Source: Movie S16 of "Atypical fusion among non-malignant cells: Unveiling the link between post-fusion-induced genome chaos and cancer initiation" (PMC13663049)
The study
The authors coculture two populations of non-transformed human breast epithelial cells (M13SV1), one expressing H2B-GFP and one H2B-mCherry, pick double-labelled hybrid clones arising from spontaneous cell fusion, and follow them from early (4–6) to late (20–22) passage, studying ploidy, DNA damage, cell division, gene expression and behaviour.

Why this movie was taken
It is one of a series of example recordings accompanying the tracking of single hybrid cells over time. It appears to be an Incucyte overlay of phase contrast (grey) with the green (H2B-GFP, chromatin) and orange (H2B-mCherry, chromatin) channels; nuclei with both signals can look yellow to orange. Cells were synchronised by double thymidine block and released before imaging. The methods give a 20× objective and one scan every 15 min for up to 72 h. No clock is printed, and this file's exact interval, clone and passage are not stated. The scale bar (200, unit not printed, presumably µm) is cut off at the left edge. A black arrow marks one cell in the first frame.

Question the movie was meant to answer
What does the marked hybrid cell do during the recording, and, if it enters mitosis, how does that proceed and what is the outcome?

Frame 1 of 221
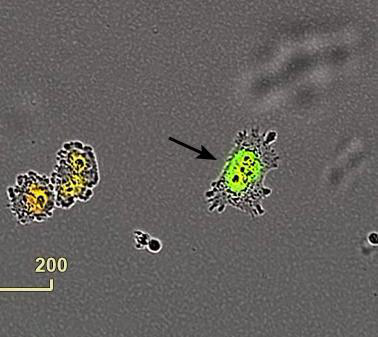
The marked cell is a breast epithelial hybrid, descended from a fusion that put two parental genomes and both histone reporters into one cell. It is in interphase: its chromatin fills one large oval nucleus, H2B-GFP is spread throughout, and several dark gaps inside are probably nucleoli, which disassemble as cells enter mitosis. H2B-GFP dominates while H2B-mCherry shows mainly in the middle, so the two reporters are unequally expressed or displayed; they cannot be read as a count of each parent's chromosomes. The cell is attached and spread, with short blunt projections around its edge that suggest an active actin cortex, perhaps still settling after release from the block. Its neighbours carry relatively more H2B-mCherry, and one outline holds two nuclear signals, either a binucleate cell or two closely pressed cells.

Double thymidine starves cells of dCTP and holds them near the G1/S boundary; after release they should replicate DNA, pass G2 and divide. A hybrid faces a harder mitosis, because fusion can double both chromosomes and centrosomes, and extra centrosomes can build multipolar spindles. Labelled chromatin will show whether this cell condenses, aligns and separates its chromosomes, and whether it yields two daughters, more, or none. Ploidy cannot be read from this image.

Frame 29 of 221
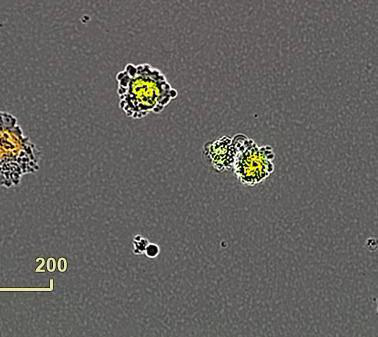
The marked hybrid is probably still in interphase, drawing in its edge and becoming more compact, with no sign of mitosis in any scan. Its nucleus keeps nucleolus-like gaps through most of the interval while its outline shrinks by roughly a quarter, and no metaphase plate or separating chromosome sets appear. At one scan per frame this spans about 7 h, perhaps S or G2 after release.

A smaller, weakly labelled cell or cell remnant drifts in and sticks to the hybrid. It first appears well away from it, lies beside it one scan later, and within another hour sits on the opposite side, pressed against it. It is therefore not an unequal daughter; its granular texture and weak histone signal suggest a loose, perhaps dying cell.

The two-nucleus neighbour keeps both nuclear signals together inside one outline, so it is probably binucleate, although one deeply lobed nucleus could look alike. It touches the H2B-mCherry-rich cell on and off for over 2 h, then separates. Thin unlabelled strands stick to that cell's margin like tails, change position between scans, and finally one lies free beside it, so they are probably settled material rather than a trailing rear.

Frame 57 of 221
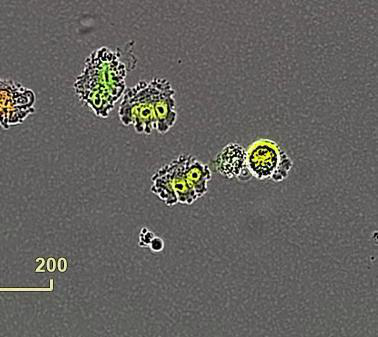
The neighbour above, the earlier two-nucleus cell, completes a division while the marked hybrid does not. That neighbour becomes a smooth, bright-edged sphere for about 1.25 h (at 15 min per frame), gathers its chromatin into an oblique band, then pinches into two similar-sized lobes within one scan, each with histone signal. The daughters respread and crawl apart on a thin, taut bridge that lasts about 2.5 h, then parts, leaving a stub: probably a late-cut cytokinetic bridge. No histone signal is evident in it, so a chromatin bridge is not supported. Each daughter shows two ring-like nuclear signals, which could be two nuclei or one lobed nucleus with prominent nucleoli.

The marked hybrid rounds, flattens briefly, then stays rounded for about 4.5 h. Its chromatin stays mottled, with no plate or separating sets, and small lobes persist around it; it never takes on the smooth, thick-haloed outline of its dividing neighbour. Prolonged mitosis is possible, but poor adhesion or stress fits better. Its weakly labelled companion remains attached.

The H2B-mCherry-rich cell also rounds and respreads smaller, suggesting division partly out of view.

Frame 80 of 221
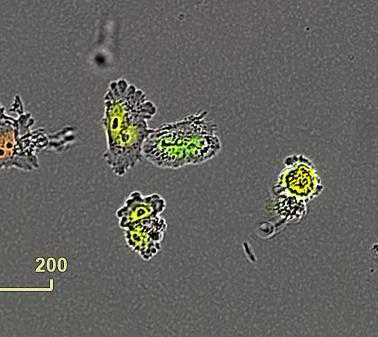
The marked hybrid is still not dividing. Over about 5.75 h (at 15 min per frame) it stays rounded and compact, with mottled chromatin and no metaphase plate, separating sets or furrow, making roughly 10 h of near-continuous rounding. That weakens normal mitosis, which took its neighbour about 1.25 h from sphere to furrow in this same dish. It also keeps pushing out small lobes, whereas mitotic cells usually suppress protrusion and its neighbour became smooth, so I now favour poor adhesion or stress in interphase; a long spindle-checkpoint arrest is not excluded. Its granular, weakly labelled companion swings around it but stays attached, and a drifting unlabelled strand settles on the pair and then projects from the companion.

The neighbour's daughters diverge. The upper one spreads broadly, its paired nuclear signals pressed together. The lower one crawls over a loose fragment that had lain on the substrate and takes it along, contracts, then stretches into two lobes with a nuclear signal in each; this could be a binucleate cell changing shape, and no mitotic figure supports a second division.

An H2B-GFP-rich cell crawls around the upper daughter, briefly losing and then regaining contact, a sign of dynamic rather than fixed junctions.

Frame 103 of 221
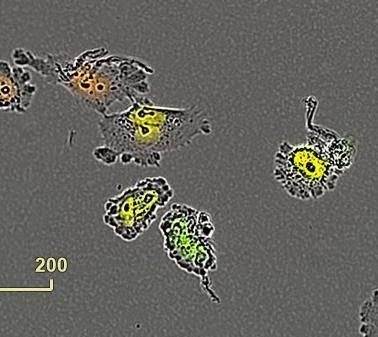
The marked hybrid reattaches and spreads without having divided. Over about 5.75 h (at 15 min per frame) its rounded body gradually flattens into a lobed skirt, and its mottled chromatin resolves into one compact nucleus with a clear nucleolus-like gap. This favours interphase rounding from poor adhesion or stress. Mitotic slippage could also end with one undivided cell, but it often leaves lobed nuclei or micronuclei, and none are evident. The granular companion and the strand stuck to it stay attached.

The upper daughter polarises: its nuclei press against a smooth, taut, concave edge while lobes push out opposite. That edge is probably a contractile actin bundle strung between two adhesions, often the rear of a crawling epithelial cell. The H2B-mCherry-rich cell crawls in, dragging an unlabelled strand that comes off whole and is left behind, so it was stuck material rather than a tail; other strands still lie on its far side as it ends up touching the upper daughter. Fusion is not shown.

The lower daughter keeps two nuclear signals as its shape changes, and at one point they are clearly separate, supporting binucleation. The H2B-GFP-rich cell touches it, takes over its loose fragment, then separates.

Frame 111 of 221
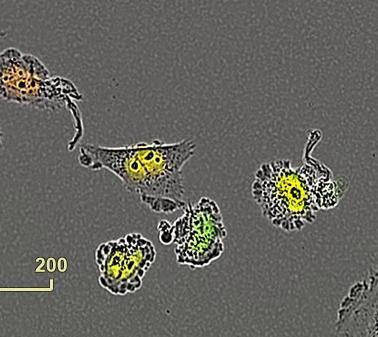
The marked hybrid remains a single, spread interphase cell. Its lobed margin and nucleolus-like gap persist for about 2 h (at 15 min per frame), with no mitotic condensation, and the granular companion stays attached. This strengthens the case that it recovered adhesion without dividing.

The H2B-mCherry-rich cell breaks contact with the upper daughter early on and crawls back the way it came, with an unlabelled strand now hanging from the side that had been touching, probably one that was already lying on it. The cells therefore did not fuse. This reversal resembles contact inhibition of locomotion, in which contact suppresses protrusion and repolarises Rac and Rho activity, though one encounter cannot establish it.

Once released, the upper daughter rebuilds its taut rear edge and sends a lamella the other way until it reaches the H2B-GFP-rich cell. Its paired nuclei pivot from stacked to side by side, probably pulled by the reorganising cytoskeleton. The lower daughter stays compact, keeps two nuclear signals, and makes only brief contacts with the H2B-GFP-rich cell, which has retracted its tail.

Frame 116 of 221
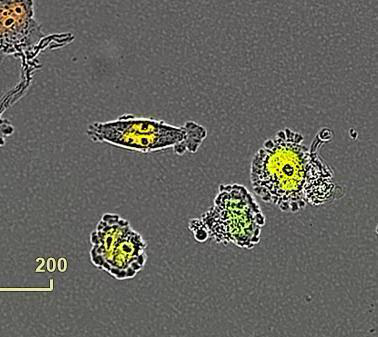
The upper daughter gives up its broad lamella and becomes a bipolar, spindle-shaped cell over about 75 min (at 15 min per frame). It leaves the H2B-GFP-rich cell first, then its lower lobe narrows and withdraws, leaving fine straight threads that are probably retraction fibres still anchored where it had adhered. The larger lamella is first at one tip, then at the opposite one, suggesting two fronts competing for Rac-driven actin assembly. Its paired nuclear signals pivot again, perhaps squeezed by the narrowing cell.

The H2B-GFP-rich cell now polarises toward the marked hybrid, with a broad front and a granular, tapered rear, and ends up almost touching it. The marked hybrid remains spread and undivided, its nucleolus-like gap and companion unchanged, while its nuclear outline widens by about a third, at least partly because the nucleus flattens as the cell spreads.

The lower daughter briefly bunches its nuclear signal, then shows two nuclei again without separating chromosomes, so this looks like a shape change rather than division. The H2B-mCherry-rich cell retreats with its branched unlabelled strands, which swing freely from one side to the other and so are not anchored rear adhesions.

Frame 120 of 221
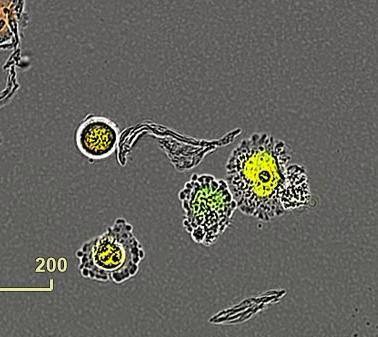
The upper daughter is probably entering mitosis. Over about an hour (at 15 min per frame) it draws in both tips, leaves fine retraction fibres and becomes a smooth, bright-edged sphere. Its nucleolus-like gaps disappear as its paired nuclear signals give way to one mottled mass, which fits chromosome condensation and nucleolar disassembly. In other cells, mitotic rounding combines adhesion loss, cortical myosin tension and osmotic pressure, making room for the spindle. If both signals were nuclei, their chromosomes could now share one spindle, perhaps with extra poles. No plate is visible yet, so detachment or stress remains possible.

The marked hybrid stays spread, with its nucleolus-like gap intact and no mitosis. Its companion remains attached but the strand that had projected from it is no longer seen. The H2B-GFP-rich cell reaches the hybrid and loses its broad-front shape while they stay touching, with no evidence of fusion.

The lower daughter heaps its nuclei into a thick central dome but keeps a lobed skirt, so mitosis is less convincing there. The thin bodies drifting in carry no histone signal, so they are not daughters.

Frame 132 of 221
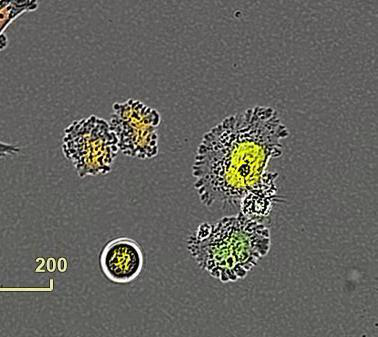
The upper daughter was indeed entering mitosis, and it divides into two. After just over an hour as a sphere it becomes two touching, similar-sized round cells, both with histone signal, within one scan (at 15 min per frame). They flatten and move apart on a short, thin bridge, then end up close again. No third daughter appears, so if its paired signals were separate nuclei, their chromosomes probably shared one functionally bipolar spindle, perhaps with extra centrosomes clustered. Accurate segregation cannot be judged: I see no plate, and the daughters' signals are irregular.

The lower daughter now probably follows, about 2 h behind its sister. It withdraws its skirt, becomes a sphere and loses its nucleolus-like gaps.

The marked hybrid stays in interphase, nucleolus-like gap intact, while its nuclear outline widens further, by roughly a sixth. It extends a broad fan away from a straight, probably contractile edge near its companion, so it can still polarise actin without dividing. The H2B-GFP-rich cell slides past and ends beside the companion, still carrying the loose fragment it took from the lower daughter: a dark bead and a granular clump, not blebs of its own.

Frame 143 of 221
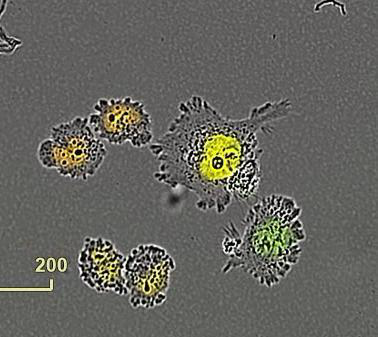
The lower daughter completes its division: within one scan its sphere becomes two similar-sized rounded cells, each with histone signal. They flatten within another 30 min (at 15 min per frame) and stay close or touching. Two daughters fit a functionally bipolar spindle, but with no plate or anaphase seen, accurate segregation cannot be judged. The sisters thus divided just over 2 h apart, about 22 and 24 h after their own birth, so this lineage is cycling.

The upper pair separates on a thin bridge, then rejoins. Clear round gaps return in their chromatin, probably nucleoli reforming as rRNA transcription resumes in G1.

The marked hybrid still has not divided after nearly 36 h, so a general culture failure is unlikely. It sends out a narrow arm, then loses its concave edge and pushes lobes toward the upper pair, while its companion settles against its nuclear region. A new dark cleft in its nucleus may be a fold or nucleolus.

The H2B-GFP-rich cell pulls away from the companion; the loose fragment it carries now sits among its retraction fibres.

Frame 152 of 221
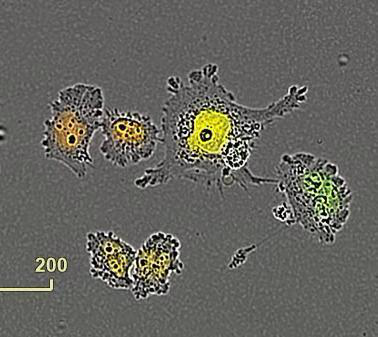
The marked hybrid stays in interphase for another roughly 2.25 h (at 15 min per frame), its nucleus mechanically deformed but not condensing. The dark cleft moves to the nuclear edge beneath the persistent nucleolus-like gap and then disappears, so it was probably a transient fold rather than a second nucleolus. Cytoskeletal pulling or pressure from the attached companion could cause this. The hybrid's lamella near the companion withdraws while arms persist elsewhere, suggesting competing protrusions.

The H2B-GFP-rich cell crawls away, stretching a tail behind it. In the last 15 min the tail thins to a thread ending in a patch of stranded cytoplasm, as happens when the cell body advances before rear adhesions release. A thin process still links it to the hybrid's side; fusion is not shown.

The lower pair now follows the upper pair into G1: discrete nucleolus-like gaps reappear within its chromatin. One upper daughter spreads a lamella while its sister flattens against or close to the hybrid.

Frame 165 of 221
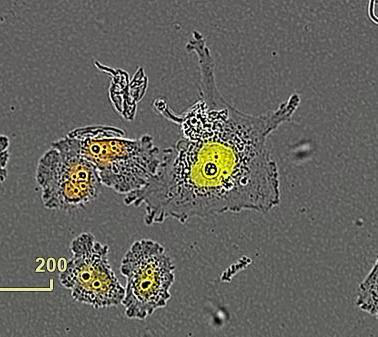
The marked hybrid remains in interphase after roughly 41 h, while its companion crosses its upper surface over about 3.25 h (at 15 min per frame). The granular companion starts beside the nucleus, lies over it partway through and ends on the other side with a process extended. While it overlies the nucleus the chromatin looks mottled, but the clear nucleolus-like gap soon reappears, so this is overlap, not condensation. The hybrid repolarises, drawing its earlier lobe into a narrow arm and spreading a broad lamella opposite.

The H2B-GFP-rich cell breaks its link with the hybrid and crawls away, shedding the fragment it had carried as a separate bead and granular clump. The hybrid's advancing margin reaches that same clump, which then moves to the nuclear edge within about 30 min and becomes harder to see. Retrograde actin flow may carry it inward; engulfment is possible but unproven.

One upper daughter touches the hybrid, then parts. Its sister polarises behind a taut edge and makes contact instead, suggesting transient junctions. The lower daughters spread further.

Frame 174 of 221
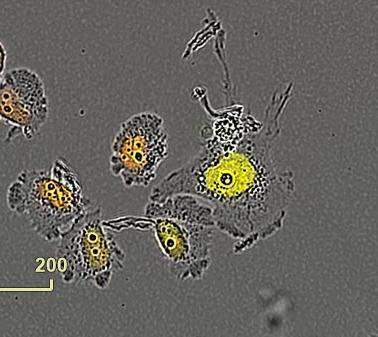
The marked hybrid crawls away from its two narrow arms, still undivided in interphase after about 43 h (at 15 min per frame). One arm breaks down into retraction fibres and the other thins to a thread, while the opposite lamella advances until it reaches the patch of cytoplasm that the H2B-GFP-rich cell left on the substrate, as happens when rear adhesions give way and the front keeps growing. The hybrid carries its companion along. A speckled patch over its nucleus is lost within about an hour while the nucleolus-like gap persists, so it was probably overlying material or a fold, not condensation.

The nearby upper daughter withdraws its lamella from the hybrid, stays close for over an hour, then ends up compact and isolated. One lower daughter polarises instead, with its nucleus against a taut rear edge and a lamella reaching into a concave notch in the hybrid's margin until they touch; fusion is not shown.

The strand now joining the lower sisters is not a cytokinetic bridge. An unlabelled body drifts in, settles between the upper daughter and the hybrid, tangles between the upper pair and then the lower pair, and part of it ends up spanning the long-separated lower sisters.

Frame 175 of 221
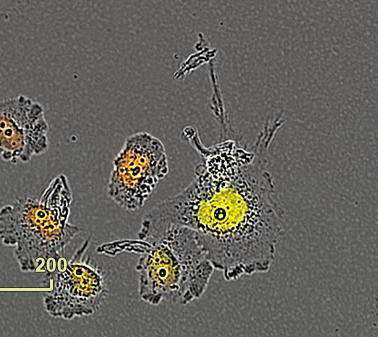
The marked hybrid stays in interphase, its nucleolus-like gap intact. Over about 15 min (at one scan per frame) its nucleus and companion move a little farther from the two retraction-fibre trails; most of the apparent displacement is a shift of the whole field. Its free edge is ruffled but hardly advances, so the body may be catching up with the lamella.

The lower daughter touching the hybrid loses its polarity. Its taut rear edge disappears, its nucleus rounds and becomes more central, and lobes appear on the former rear side. The bright ridge at the contact fades to a fine line as the two margins lie flush. Contact may have slackened its rear actomyosin bundle, but no fusion is shown.

Its sister polarises the opposite way, retracting into a compact crescent with its nucleus near a rear edge that trails fibres. The strand comes free of this sister but stays on the other, further evidence against a cytokinetic bridge.

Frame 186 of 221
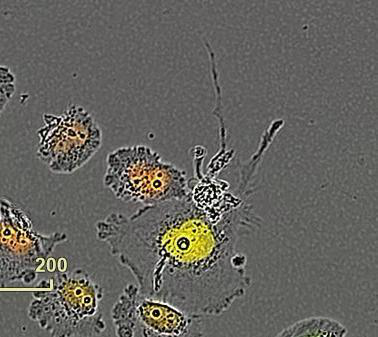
The marked hybrid turns as it crawls, still in interphase after about 46 h (at 15 min per frame), with one nucleolus-like gap and no condensation. Its lamella on the side away from the lower daughter advances for nearly 2 h, then withdraws within about 30 min, leaving fine fibres, while a broad sheet spreads toward the upper daughter and past the lower one. Probably Rac-driven actin assembly has moved to a new front. As the first lamella runs over the H2B-GFP-rich cell's stranded patch, the rod-like patch balls up within about 15–30 min, lies inside the margin, and is left outside again when the lamella withdraws: local traction or actin flow can gather loose material without taking it in.

An unlabelled fragment that had settled on the hybrid's old tail slides along the thread until it reaches the companion, perhaps pulled in by tension in the tail or carried by surface transport.

The lower daughter repolarises away from the hybrid within about an hour, its nucleus against a taut edge facing the former contact. This resembles contact inhibition of locomotion, but the hybrid then spreads back toward it, under or over the strand, which now appears detached from the daughter. The upper daughter extends a lamella and touches the hybrid-companion border; fusion is not shown.

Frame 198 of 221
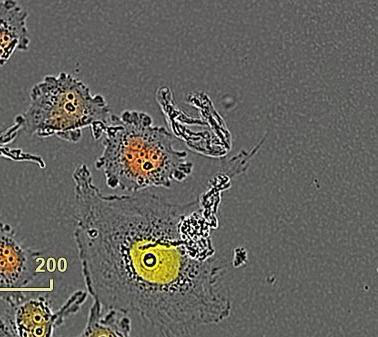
The marked hybrid searches several directions in turn, still in interphase after about 49 h (at 15 min per frame). It narrows its side facing away from the companion into a long arm that reaches the upper daughter's H2B-mCherry-rich sister, while a second arm extends toward a returning H2B-GFP-rich cell. Those two touch briefly, then the H2B-GFP-rich cell leaves and the second arm withdraws past the balled-up patch, which was already lying outside the margin. A broad lamella replaces the first arm. Neither contact shows fusion.

The unlabelled strand slides inward across the nuclear region within about 1.5 h, and a dark line then stays along the nuclear edge, running to the companion. This favours surface transport, probably by retrograde actin flow; a nuclear fold may contribute to the line. The single nucleolus-like gap persists, so condensation is unlikely. The two old tails waste to fine fibres as the companion draws out into a chain.

The upper daughter leaves the companion border and keeps a thin contact with a neighbour, a cell that crawled in from outside the field rather than its own sister.

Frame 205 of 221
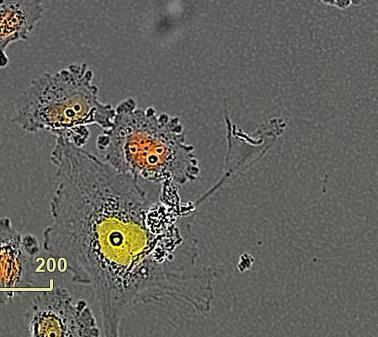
The marked hybrid is still an undivided interphase cell after about 51 h (at 15 min per frame), with one nucleolus-like gap and no chromosome condensation. The dark line sweeps from one side of that gap to the other and ends along the opposite nuclear edge, while its other end stays at the companion. This favours a strand hinged there and lying over or under the nucleus; a nuclear fold alone, as I allowed earlier, now looks less likely. The nucleus may also be turning.

The hybrid first withdraws its outer lamella into fine fibres, then respreads there. In the last 15–30 min it fills the concave gap facing the upper daughter, probably by renewed actin assembly, until their margins meet or nearly meet. The companion swings its chain onto the same daughter, while a thread still ties it to the old tail. No fusion is shown.

The upper daughter's link to its neighbour thins or breaks, then broadens again, consistent with transient adhesion. A thin unlabelled body overlies it for one scan, then is gone, so it was loosely attached.

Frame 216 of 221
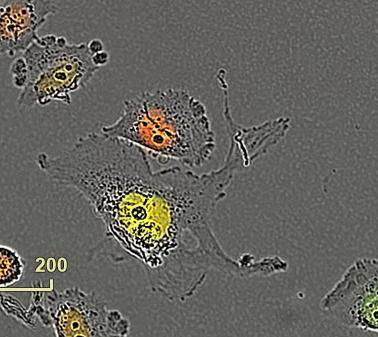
The marked hybrid repolarises and remains an undivided interphase cell after about 54 h (at 15 min per frame). Its nucleolus-like gap persists. Mottling over part of the nucleus appears only as the granular companion slides onto it in the last hour, so this looks like overlap rather than condensation. The companion had reached the upper daughter with its chain. The chain breaks off from the main body, and both pieces then draw in around the nucleus, probably by retrograde actin flow.

The hybrid withdraws its flank on the far side into a straighter edge with fine retraction fibres, and sends out arms elsewhere. One arm reaches a loose fragment. Another margin meets the old tail, which thickens where they join, so the hybrid may be reusing its own retraction track for adhesion.

The upper daughter loses its neighbour and forms a taut edge facing the hybrid, with its lamella pointing away, again resembling contact inhibition. The dark lines later crossing its nucleus are probably settled unlabelled strands. An H2B-mCherry-rich cell at the left edge finally rounds up, possibly entering mitosis.

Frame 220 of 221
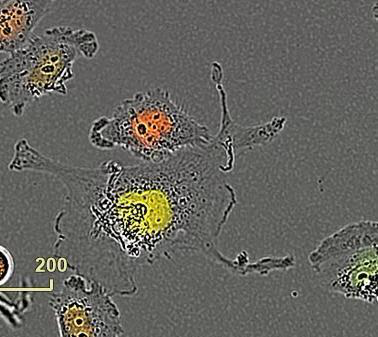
The marked hybrid spreads on several fronts at once, still an undivided interphase cell after about 55 h (at 15 min per frame). It closes the gap beneath the upper daughter within about 15 min, then pushes a convex lamella between its two outer arms and a thin sheet past the companion until it meets or nearly meets the lower neighbour. Its opposite arm lengthens into a fan-shaped tip. Renewed actin assembly probably drives this, with no one front dominating. The companion spreads along the nuclear flank and extends a knobbed process, while the nucleolus-like gap persists. Prolonged cell-cycle arrest is plausible, and so are further rounds of DNA replication without division, but the images do not report its stage.

The upper daughter reverses polarity: its ruffled front collapses, its taut edge slackens, and a ruffle forms at the opposite end. The dark lines over its nucleus fade as it reshapes, probably as the settled strands shift.

The H2B-mCherry-rich cell at the edge becomes a smooth, bright-rimmed sphere, strengthening the case for mitosis, but no division is seen.

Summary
Hybrid epithelial cells carry two merged genomes, and dividing them requires DNA replication and a spindle that makes two sets. Here neighbouring cells did divide, while the marked hybrid showed no division in about 55 h (assuming 15 min per frame). It began spread in interphase, was rounded from about 7.5 to 20 h, apart from one brief flattening, with mottled chromatin and continuing protrusions, and had respread with one nucleus by 25.5 h. It then crawled, repeatedly moved its lamellae and became much broader and flatter. Its nuclear outline shrank by about half during rounding, then widened to about 1.5 times its first size. A granular companion that drifted in at about 5.5 h stayed attached or overlying it.

A neighbour, apparently binucleate, divided at about 9 h after just over an hour as a sphere. Its daughters divided at about 31 and 33 h, each into two visible cells. Nucleolus-like gaps then returned, as expected in G1. Contacts between cells formed and broke without evident fusion. Many tail-like strands were drifting unlabelled material that stuck to cells, and a loose fragment passed from the lower daughter to the H2B-GFP-rich cell and then to the hybrid. An H2B-mCherry-rich cell, probably the upper daughter's sister, was rounded at the end, about 23 h after its birth, possibly in mitosis.

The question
The marked hybrid most likely stays one undivided, motile interphase cell whose nucleus enlarges. Frames 111, 143, 186 and 220 show one main nucleus with a nucleolus-like gap, and there is no metaphase plate, anaphase or furrow. The companion is not a missed daughter: it appears away from the hybrid at frame 23 and is beside it at frame 24. The movie answers partly. The final outcome is fairly clear, but the rounding around frames 30–80 could be poor adhesion, stress or a long mitotic arrest followed by slippage. Three divisions nearby took 1.25–1.5 h from smooth sphere to furrow (frames 31–36, 119–124 and 127–133); the hybrid kept lobes and never looked like those spheres, which favours interphase. These divisions also make general culture failure unlikely. The movie cannot show ploidy, DNA damage, cell-cycle stage or whether the arrest is permanent.

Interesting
1. The hybrid and its nucleus enlarge without division, and its several nucleolus-like gaps (frame 1) give way to one prominent gap (frames 143–220). This could mean an endocycle, in which DNA replicates without mitosis; the study's Movie S6, described as an endocycle, also shows a spreading hybrid with one very large nucleus among dividing neighbours. Senescence-like arrest with nucleolar fusion is an alternative, and flattening alone widens a nuclear outline. Confidence is high for spreading and a wider nucleus, low for mechanism. Test with FUCCI or PCNA imaging, EdU, DNA content, p21 and fibrillarin.

2. Reporter balance changes in every double-labelled line followed: the displayed signal moves toward H2B-mCherry in the hybrid, in both daughters' lineages and in the H2B-mCherry-rich cells. A shared drift points first to imaging, bleaching or display, or to a common expression change, rather than to chromosome loss in the hybrid. On top of it, the upper daughter's lineage becomes more H2B-mCherry-rich than the lower one's, though the sisters began alike; unequal expression, silencing or unequal segregation could explain that. Confidence is moderate for the sister difference, low for cause. Test with raw intensities, reporter-locus FISH and single-cell sequencing.

3. An apparently binucleate lineage keeps dividing into two. Both first-generation daughters again show paired nuclear signals, whereas a shared bipolar spindle would usually leave one nucleus each, so lobed nuclei or chromosomes segregating in two groups are possible; the next generation shows single oval nuclei. Its daughters divide just over 2 h apart. Confidence is high for two-way division, low for true binucleation or centrosome clustering. Test with live membrane, tubulin and centrin labels, then karyotype the daughters.

